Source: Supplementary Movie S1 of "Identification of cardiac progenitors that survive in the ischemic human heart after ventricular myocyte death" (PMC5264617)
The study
The authors examine atypically-shaped cardiomyocytes (ACMs), a cell type cultured from the fraction of adult mouse ventricle left after ordinary cardiomyocytes are removed. They study these cells in mouse cultures and look for their counterparts in human heart tissue.

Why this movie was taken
It is part of the basic description of mouse ACMs in culture. Cells from C57BL/6J mouse heart were grown in semisolid methylcellulose medium, with ACMs co-cultured with the ventricular myocyte fraction from the same heart, and filmed after 20 days. Fibroblast-like cells from the heart tissue are also in the dish. It is a single-panel, phase-contrast view with no fluorescent marker and no drug or ischemia treatment stated. The frames carry no labels, clock or scale bar; frame interval, playback speed and scale are not given for the movie. The dotted green line at the right edge is not explained.

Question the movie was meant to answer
What do the different cells in this long-term co-culture do over the recording, does anything move, and if so where, with what timing, and how do neighbouring cells behave?

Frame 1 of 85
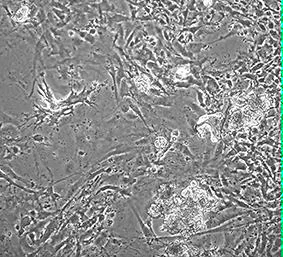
This culture brings together atypically-shaped cardiomyocytes (ACMs), the ventricular myocyte fraction and fibroblast-like cells from one adult mouse heart, now 20 days into culture. Adult ventricular myocytes normally stay quiet until a neighbour excites them, and in this kind of co-culture they shrink and die, while ACMs are known from other work to survive over a month, branch, grow upward into thick bodies, fuse and beat spontaneously [PMC9313223]: the membrane depolarizes by itself, calcium rises and the myofibrils shorten. The movie therefore tests which cells contract, how regularly, and whether neighbours contract too, through electrical coupling, or are merely pulled through their attachments.

Flat, spindle-shaped, fibroblast-like cells have spread into a sheet that is sparse on one side and crowded on the other, with aligned bundles that could transmit pull. On the sparse side, a thick, phase-bright cell or small cluster extends many tapering branches. Granular, refractile clumps sit beside a bright, bent body at the edge of the crowded region, on the sheet farther along, and just beyond that large clump at the edge of the field. Each clump could be rounded, dying myocytes with debris, or thick living ACMs; shape alone cannot decide without a marker. A single frame cannot show beating, so the contractile state is still unknown.

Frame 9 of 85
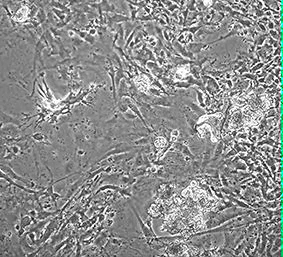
The branched cell, or small cluster, on the sparse side has contracted, so it is the first confirmed excitable, beating-type cell here and now a much stronger ACM candidate. It holds its shape through frame 8, then by frame 9 its lower and side branches are drawn in and its body is more compact and phase-bright. A change within one frame step, after a quiet period, fits a twitch rather than slow crawling or retraction. Most likely an action potential raised calcium and the myofibrils shortened, though neither voltage nor calcium is seen.

The flat spindle cells between it and the crowded region shift slightly toward it, as do the thin process on its other side and granules on the sheet below. Movement converging on the contracting cell suggests passive pulling through shared attachments rather than contraction of their own. The bent bright body and the granular clumps show no clear contraction, so this beat has not visibly recruited them. One twitch cannot establish rhythm.

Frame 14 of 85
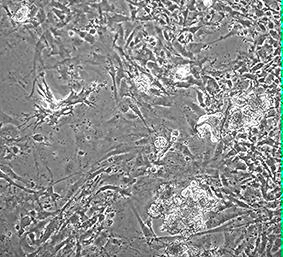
The branched cell, or cluster, is relaxing, which completes the reversible cycle expected of a heartbeat-like twitch and makes permanent retraction of its arms unlikely. It stays compact through frame 10, begins to open by frame 12, and by frame 14 its lower and side branches have spread outward again and its body is less dense. Shortening took a single frame step, whereas lengthening is spread over several. That asymmetry is typical of cardiac muscle, where calcium release is abrupt but relaxation must wait for calcium to be pumped back into the sarcoplasmic reticulum or out of the cell, and for cross-bridges to detach. Elastic recoil of the cell and its stretched attachments probably helps re-extend the arms.

The neighbouring spindle cells, the thin process and the sheet granules drift back outward as it relaxes, supporting passive tethering. The bent body and granular clumps still show no contraction of their own, and no second beat has started.

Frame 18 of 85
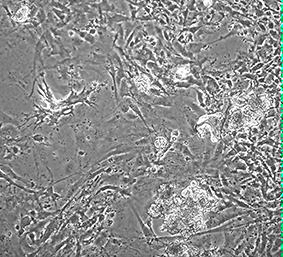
The branched cell, or cluster, finishes relaxing and comes to rest. At frame 14 roughly a fifth of the shortening still remained; by frame 18 the arms have re-extended and the body has regained the shape it had before the beat. The whole twitch therefore lasted about nine frames, with a slow tail, as expected while the last calcium is removed and the remaining cross-bridges let go. In a spontaneously beating cardiomyocyte, the rest that follows is when calcium stays low and the membrane may drift slowly back toward threshold. Phase contrast cannot show that drift, so the cell could equally be electrically silent until a neighbour excites it.

The spindle cells, thin process and granules around it ease back over the same frames and then stop, which again fits passive tethering. The crowded region, bent body and granular clumps show no delayed contraction, so there is still no sign that the first beat spread to them. Whether the cell is rhythmic depends on a second twitch, which has not yet come.

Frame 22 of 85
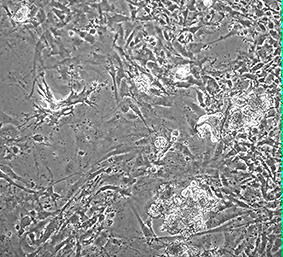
The branched cell, or cluster, is still at rest. Its arms and body keep their relaxed shape through frame 22, and the tethered spindle cells and thin process around it stay still as well. The bent body, crowded sheet and granular clumps show no contraction either.

The pause is still shorter than the twitch: shortening and relaxation took about nine frames, from 9 to 18, and the rest so far has lasted only about five. It is therefore too early to say what limits the beating rate, the membrane's drift to threshold or an outside trigger. The full return to resting shape, with no creeping tension in the attached neighbours, does argue against a lasting contracture, which might be expected if calcium were overloading the cell.

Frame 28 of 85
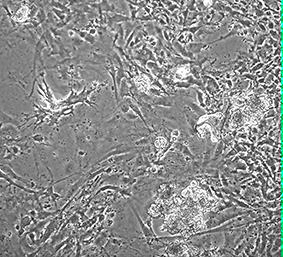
A second contractile centre appears: the granular clump beside the bent body contracts. The clump is unchanged at frame 24, and by frame 28 its granules and the packed cells around it are drawn toward a point inside it. This inward movement, arising within one renewal of the picture, fits a beating cardiomyocyte, so the clump holds living contractile cells and is probably a thick ACM or a cluster of them.

The branched cell stays in diastole-like rest, its arms spread and its attached spindle cells unmoved, 19 frames after its own beat began. The two centres are therefore not in step, and neither has visibly recruited the other. Independent pacemakers would behave this way, and ACMs are known to differ from one another in rhythm [PMC9313223].

The bent body keeps its shape but is tugged very slightly toward the contracting clump; it had shifted as slightly toward the branched cell at frame 9. That suggests a passive body held between two pulling cells rather than one that contracts.

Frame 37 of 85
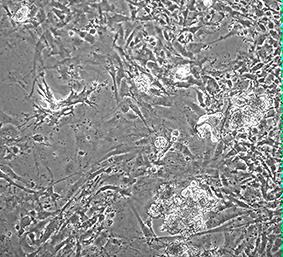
The granular clump beside the bent body completes most of a beat while the branched cell rests. The clump's inward pull deepens from frame 28 to a peak near frame 31, then eases, and by frame 37 well under half of it remains. It therefore shortens quickly and lets go slowly, like the branched cell, which supports a calcium-driven contraction over a shift of loose debris. The bent body is drawn a little toward the clump and released late, as a tethered neighbour would be.

The branched cell has not joined in: its arms stay spread and its spindle cells unpulled, with at least 28 frames gone since its first contraction began. If it is rhythmic, its nine-frame twitch fills at most about a third of each cycle, leaving time for calcium to be cleared, so slow or unreliable triggering probably sets the delay.

The large clump farther along the sheet stays still. The fibroblast-like cells have not visibly crawled either; such cells usually migrate over many minutes to hours, so this fits a recording of seconds or perhaps minutes.

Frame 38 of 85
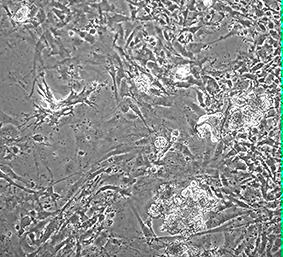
The granular clump beside the bent body keeps relaxing: its granules and the packed cells next to it move outward again between frames 37 and 38, leaving only a trace of the contraction that peaked near frame 31. The bent body slides back with it. Release spread over so many frames suggests slow calcium removal, or slow recoil of a thick, crowded body.

The branched cell, or cluster, stays relaxed into frame 38, with its arms fully spread and its spindle-shaped neighbours not drawn toward it. Its first contraction developed within one renewal of the picture, so a new beat of similar strength should already be visible had it begun. The interval since that onset is now at least 29 frames. The neighbouring clump's beat has come and largely gone without an immediate response from it, which argues against tight electrical coupling between the two. The large clump is still mechanically quiet, though phase contrast would miss electrical or calcium activity that produced no shortening.

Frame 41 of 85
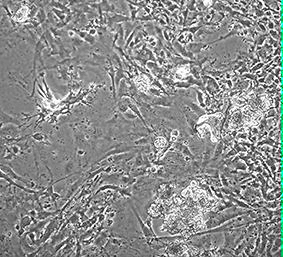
The branched cell, or cluster, has beaten a second time, so it is repeatedly excitable rather than a cell that twitched once. It is still relaxed at frame 40, and by frame 41 its lower and side branches are pulled in and its centre is denser and more phase-bright. Shortening is again complete within one renewal of the picture, as expected if an action potential triggers abrupt calcium release along the arms.

The two onsets are about 32 frames apart. The clump beside the bent body began its own beat some 13 frames earlier and is only just finishing its relaxation. It could in principle have triggered this beat, but a delay longer than a whole twitch makes conducted excitation unlikely, and spontaneous pacemaking is simpler. One interval cannot show regularity; a steady rhythm would bring the next beat near frame 73.

The spindle cells toward the crowded region and the granules below move toward the cell again, and the bent body shifts slightly the same way, strengthening the case for passive tethering. Neither clump contracts with this beat.

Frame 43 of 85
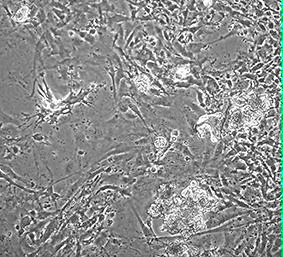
The branched cell, or cluster, is just starting to relax from its second beat. Its centre is still dense at frame 43, but the lower edge and side branch have eased slightly outward and fine gaps between the branches are reopening. Most of the shortening persists two frames after it appeared, whereas the contraction itself took about one step. The first beat followed the same course, staying compact before opening over several frames. This repeat suggests that the slow phase is a property of the cell, probably set by calcium removal and cross-bridge detachment, with elastic recoil helping.

The nearest granules on the sheet below and the spindle cell toward the crowded region shift slightly away from it, in step with its release. Such small, reversing movements again fit passive tethering. The bent body and granular clumps show no delayed shortening, so there is still no visible sign that this beat has spread to them.

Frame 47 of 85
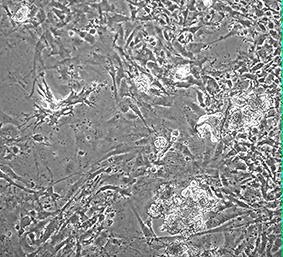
The branched cell, or cluster, has largely relaxed from its second beat. Between frames 43 and 47 its side branches ease outward and the gaps between them reopen, so that less than a fifth of the shortening is left at frame 47. The first beat had reached about the same stage five frames after onset, against six here. Two twitches with similarly fast shortening and slower release suggest that the cell repeats much the same calcium cycle each time: release, then removal by pumps and exchangers while cross-bridges detach. The near-complete recovery of length also shows no sign of tension building up from beat to beat.

The spindle cell toward the crowded region drifts back as the branches re-extend, as expected of a tethered neighbour losing its pull. The bent body, both granular clumps and the crowded sheet start no contraction of their own, so this beat, like the first, has remained visibly confined to the branched cell.

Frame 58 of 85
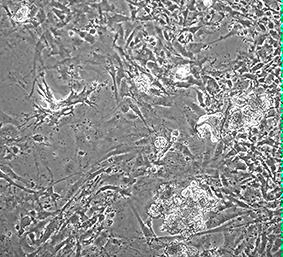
A third contractile centre appears: the small granular body beyond the large clump, cut by the edge of the field, contracts. It is at rest through frame 55, and by frame 56 it is pulled sideways along its length, dragging the flat tissue next to it. The movement is strongest inside the body and dies away on both sides, which fits a contracting cardiomyocyte, although part of it lies out of view and may be pulled by a cell there. It stays shortened through frame 58.

The branched cell, or cluster, has meanwhile returned to mechanical rest, fully re-extended by about frame 51 with its spindle cells settled, and does not respond. It is 17 frames past its second onset with no extra twitch. This matters because a cell overloaded with calcium can release it spontaneously from the sarcoplasmic reticulum and produce aftercontractions; none is visible, although small local releases could go unseen.

The bent body, its neighbouring clump and the large clump do not contract either, so this newly active body seems to follow its own timing.

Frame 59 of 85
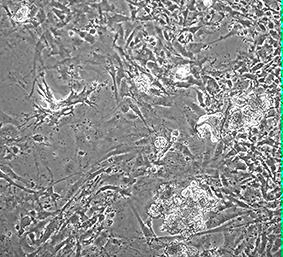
The granular body at the edge of the field is still held in contraction at frame 59, with no sign yet of release. The picture is not renewed between frames 56 and 60, so this hold says little about how long the cell really stays short.

The branched cell, or cluster, remains at mechanical rest, 18 frames after its second beat began, with its arms spread and its attached spindle cells in the same place. This is still well short of the first interval of about 32 frames, so the silence neither supports nor weakens a regular pacemaker.

The bent body, the clump beside it and the crowded cells around them keep their shape and spacing. The large clump next to the contracting body is at most faintly tugged, so it has not been set beating by its neighbour. Proximity alone is evidently not enough to couple these cells visibly, though electrical activity without shortening would go unseen.

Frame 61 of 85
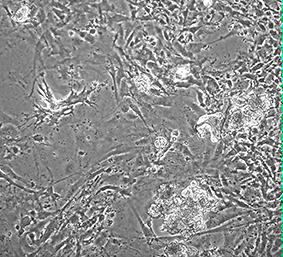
The granular body at the edge of the field reaches its strongest shortening around frame 61, slightly deeper than when it began at frame 56. The long strand between it and the large clump is tugged faintly toward it, as a passive attachment would be.

The large granular clump is mechanically quiet. The spindle cells running from its edge into the sheet keep their position and curvature, and its texture changes little. Spindle cells near the branched cell shift visibly when it shortens, so these probably would too if cardiomyocytes in the clump contracted strongly and were attached to them. Their stillness argues against a forceful beat there at this moment, but not against weak or purely electrical activity.

The branched cell, or cluster, stays at rest 20 frames after its second beat began, with its arms spread and its spindle cells unmoved. It therefore ignores the edge body's beat, as it did that of the clump beside the bent body, which favours separate pacemakers over a shared one.

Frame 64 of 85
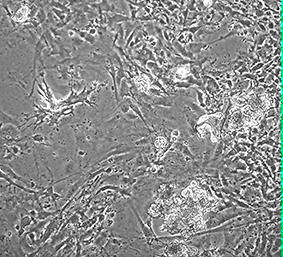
The granular body at the edge of the field begins to relax: by frame 64 it has given back roughly a quarter of its shortening, and the strand beside it eases with it. Once again shortening was abrupt and release is slower, as in the other beating cells, which supports calcium-driven contraction over drift or a shift of debris.

The branched cell, or cluster, is still at mechanical rest, 23 frames after its second beat began. Its arms stay spread, its centre is no denser, and its attached spindle cells are not drawn in. The first interval was about 32 frames, so a third beat is not yet due if the rhythm is steady; the membrane may be drifting toward threshold, but phase contrast cannot show this.

The bent body, the clump beside it and the large clump keep their shape and spacing. Three separate places have now contracted, at different times and without visibly setting one another off.

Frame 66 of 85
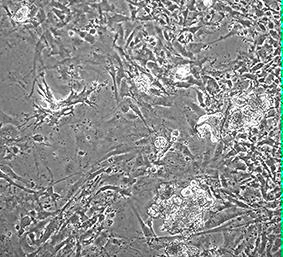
The large granular clump contracts, so it too holds living, beating cells. Between frames 65 and 66 its opposite sides are drawn toward a centre near the crowded-sheet side: the far margin shifts inward, the round, bright-walled bodies along its upper edge crowd together, and the spindle cells running from its edge into the sheet are pulled toward it, some more than the clump margin itself. Opposed movement from both sides, reaching attached neighbours, is hard to explain by debris settling or a vertical shift, and fits abrupt shortening of a thick ACM or a cluster of them.

The granular body at the field edge is still partly shortened from its own beat and is tugged toward the clump. Its contraction began ten frames earlier, too long a lead for ordinary conduction between touching cells, so it probably did not trigger the clump directly.

The branched cell, or cluster, remains relaxed 25 frames after its second beat began, out of step with the clump. The bent body is still passive.

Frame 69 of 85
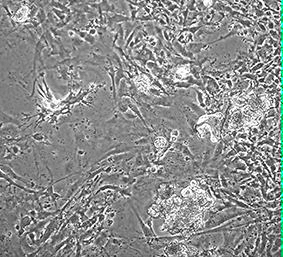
The branched cell, or cluster, has beaten a third time, so its activity is recurrent. Between frames 66 and 69 its side branches draw inward and its lower edge becomes more compact, again consistent with abrupt calcium release and myofibril shortening. The new interval is about 28 frames, against about 32 before. Each picture is repeated for two to five frames, so a difference this small cannot separate an uneven rhythm from a steady one.

The spindle cells toward the crowded region and the granules below move toward it, supporting passive tethering.

The large clump is still contracted, with its spindle cells held in. Its beat began about three frames before this one, so a trigger is conceivable here, but the second beat had no such partner; overlap of independent rhythms is simpler. The granular body at the field edge also shortens further, in the same direction as at frame 56, which looks like a second beat begun before the first had fully relaxed. The bent body is pulled only slightly.

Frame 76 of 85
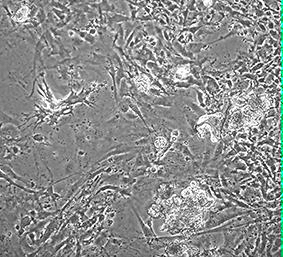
The branched cell, or cluster, is releasing its third contraction. It is still nearly fully drawn in at frame 74, and by frame 76 about a quarter of the shortening remains: the side branch has lengthened, the lower processes have spread and the gaps between them have reopened. The stages match the first two beats closely: full shortening, a slightly eased state, then about a fifth to a quarter left. The picture is not renewed from frame 69 to 73, so the apparent hold does not show that this beat lasted longer. The spindle cells toward the crowded region and the granules below follow the cell outward.

The large clump relaxes much more slowly. Ten frames after onset its pulled-in spindle cells have recovered less than half their shift, and its far margin is still drawn in. A slower calcium decline, or a thick body with much passive tissue to re-extend, could explain this. The granular body at the field edge is letting go as well, with about half its latest shortening left. The clump beside the bent body stays quiet.

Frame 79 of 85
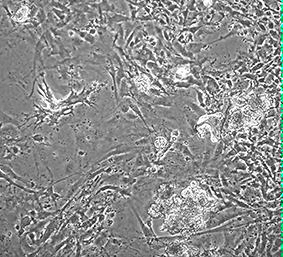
The branched cell, or cluster, has all but finished relaxing from its third beat. Most of the re-lengthening was done by frame 76; by frame 79 only a trace of shortening is left and the nearest spindle cells have settled with it. Each of its three contractions has thus been fully or almost fully reversed within about ten frames, which argues against a developing contracture. Calcium has probably been cleared again, although only length is visible here.

The large clump is still relaxing. Its margins spread apart again and the spindle cells along its edge slide back toward the sheet, yet roughly a third of their shift remains 13 frames after onset, when the branched cell would long have been at rest. The granular body at the field edge has also re-extended most of the way. These two slower bodies share a thick, heaped form, so mechanics may matter as much as calcium handling. The bent body is back in place, and the clump beside it has not beaten again.

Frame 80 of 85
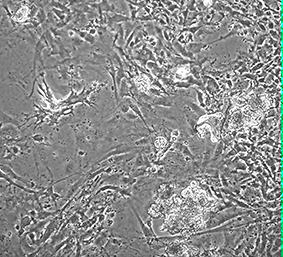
The branched cell, or cluster, stays at mechanical rest from frame 79 to frame 80. Its arms keep their spread shape and its attached spindle cells stay in place, so relaxation from the third beat is almost complete and no early aftercontraction has followed. If its intervals remain near 28 to 32 frames, the next beat would come after the recording ends at frame 85, so silence in the remaining frames would not show that pacing has stopped.

The large clump and the granular body at the field edge both keep a small residual shortening, unchanged from frame 79 because the picture is not renewed. The clump beside the bent body stays relaxed. No centre starts a new beat at this moment, although electrical activity without shortening would go unseen.

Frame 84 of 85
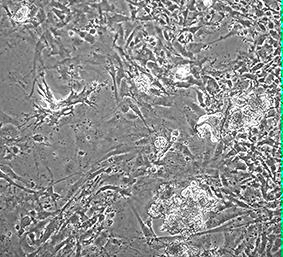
The branched cell, or cluster, is fully relaxed at frame 84, its arms spread and its tethered spindle cells settled, 15 to 18 frames after its third beat began. Its earlier intervals were longer than this, so the silence says nothing against continued pacing. The large clump and the granular body at the field edge have also nearly regained their resting form, which makes their contractions reversible beats rather than collapse.

Across the recording, four separate bodies have contracted, each on its own timing: the branched cell three times, the clump beside the bent body once, the large clump once, and the edge body once with probably a second beat added before it relaxed. None consistently leads another, so independent pacemaking is the simplest explanation, though unseen electrical links are not excluded. Spindle cells and the bent body moved only toward whichever neighbour was contracting, as passive tethers would. Spontaneous, unsynchronized beating and irregular form make all four strong ACM candidates, though a marker would be needed to confirm them.

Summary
This 20-day heart culture contains four bodies that beat separately while tethered to fibroblast-like neighbours. The branched cell, or small cluster, shortened by frames 9, 41 and 69. The granular clump beside the bent body contracted by frame 28, peaked near 31 and relaxed into the 40s. The small granular body at the field edge contracted by frame 56 and probably again by 69, before it had fully relaxed. The large granular clump contracted by frame 66 and was almost relaxed by 84. All shortened abruptly and released more slowly, as expected of rapid calcium release and slower calcium removal, though only movement was visible. The branched cell needed about ten frames to relax, the large clump at least eighteen.

Spindle cells moved toward whichever neighbour contracted and back again. The bent body was tugged faintly toward the branched cell at its beats and the opposite way when its neighbouring clump beat, so it is probably passive.

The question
The movie answers well what moves and where. Four centres beat individually, in agreement with the movie's own description of four ACMs beating individually, and they are not synchronized. Beats of different centres sometimes overlap, as at frames 66 to 69, but no centre consistently leads. Neighbouring fibroblast-like cells are pulled along without evident contraction of their own; in other work ACMs likewise pull attached cells as they beat [PMC9313223].

Timing is answered only partly. The branched cell's intervals are about 32 and 28 frames, but each picture is repeated for two to five frames, so this is compatible with a steady or a mildly uneven rhythm. The other rhythms cannot be measured from one or two beats. Without a frame interval, rates are unknown. Intrinsic pacing is likely but unproven, electrical coupling is untested, and without markers the cell types rest on behaviour and shape.

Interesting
1. The cells beat apart although they share one sheet. Weak gap-junction coupling through fibroblasts, or none, would explain it. Confidence that they are unsynchronized is high; confidence in the cause is low. Calcium imaging of all four, with connexin 43 staining and gap-junction block, would test this.

2. The thick clumps relax more slowly than the branched cell. Slower calcium removal, a longer action potential, several cells firing one after another, or the load of a heaped body could be responsible. Confidence in the difference is moderate for the large clump, seen once; confidence in the cause is low. Simultaneous voltage, calcium and length recording would separate these.

3. The edge body seems to shorten a second time before it has relaxed. This could be a premature beat; irregular automaticity is reported in ACMs [PMC9313223]. A pull from an unseen neighbour outside the field could look the same. Confidence is low to moderate. A wider field and longer recording would decide.

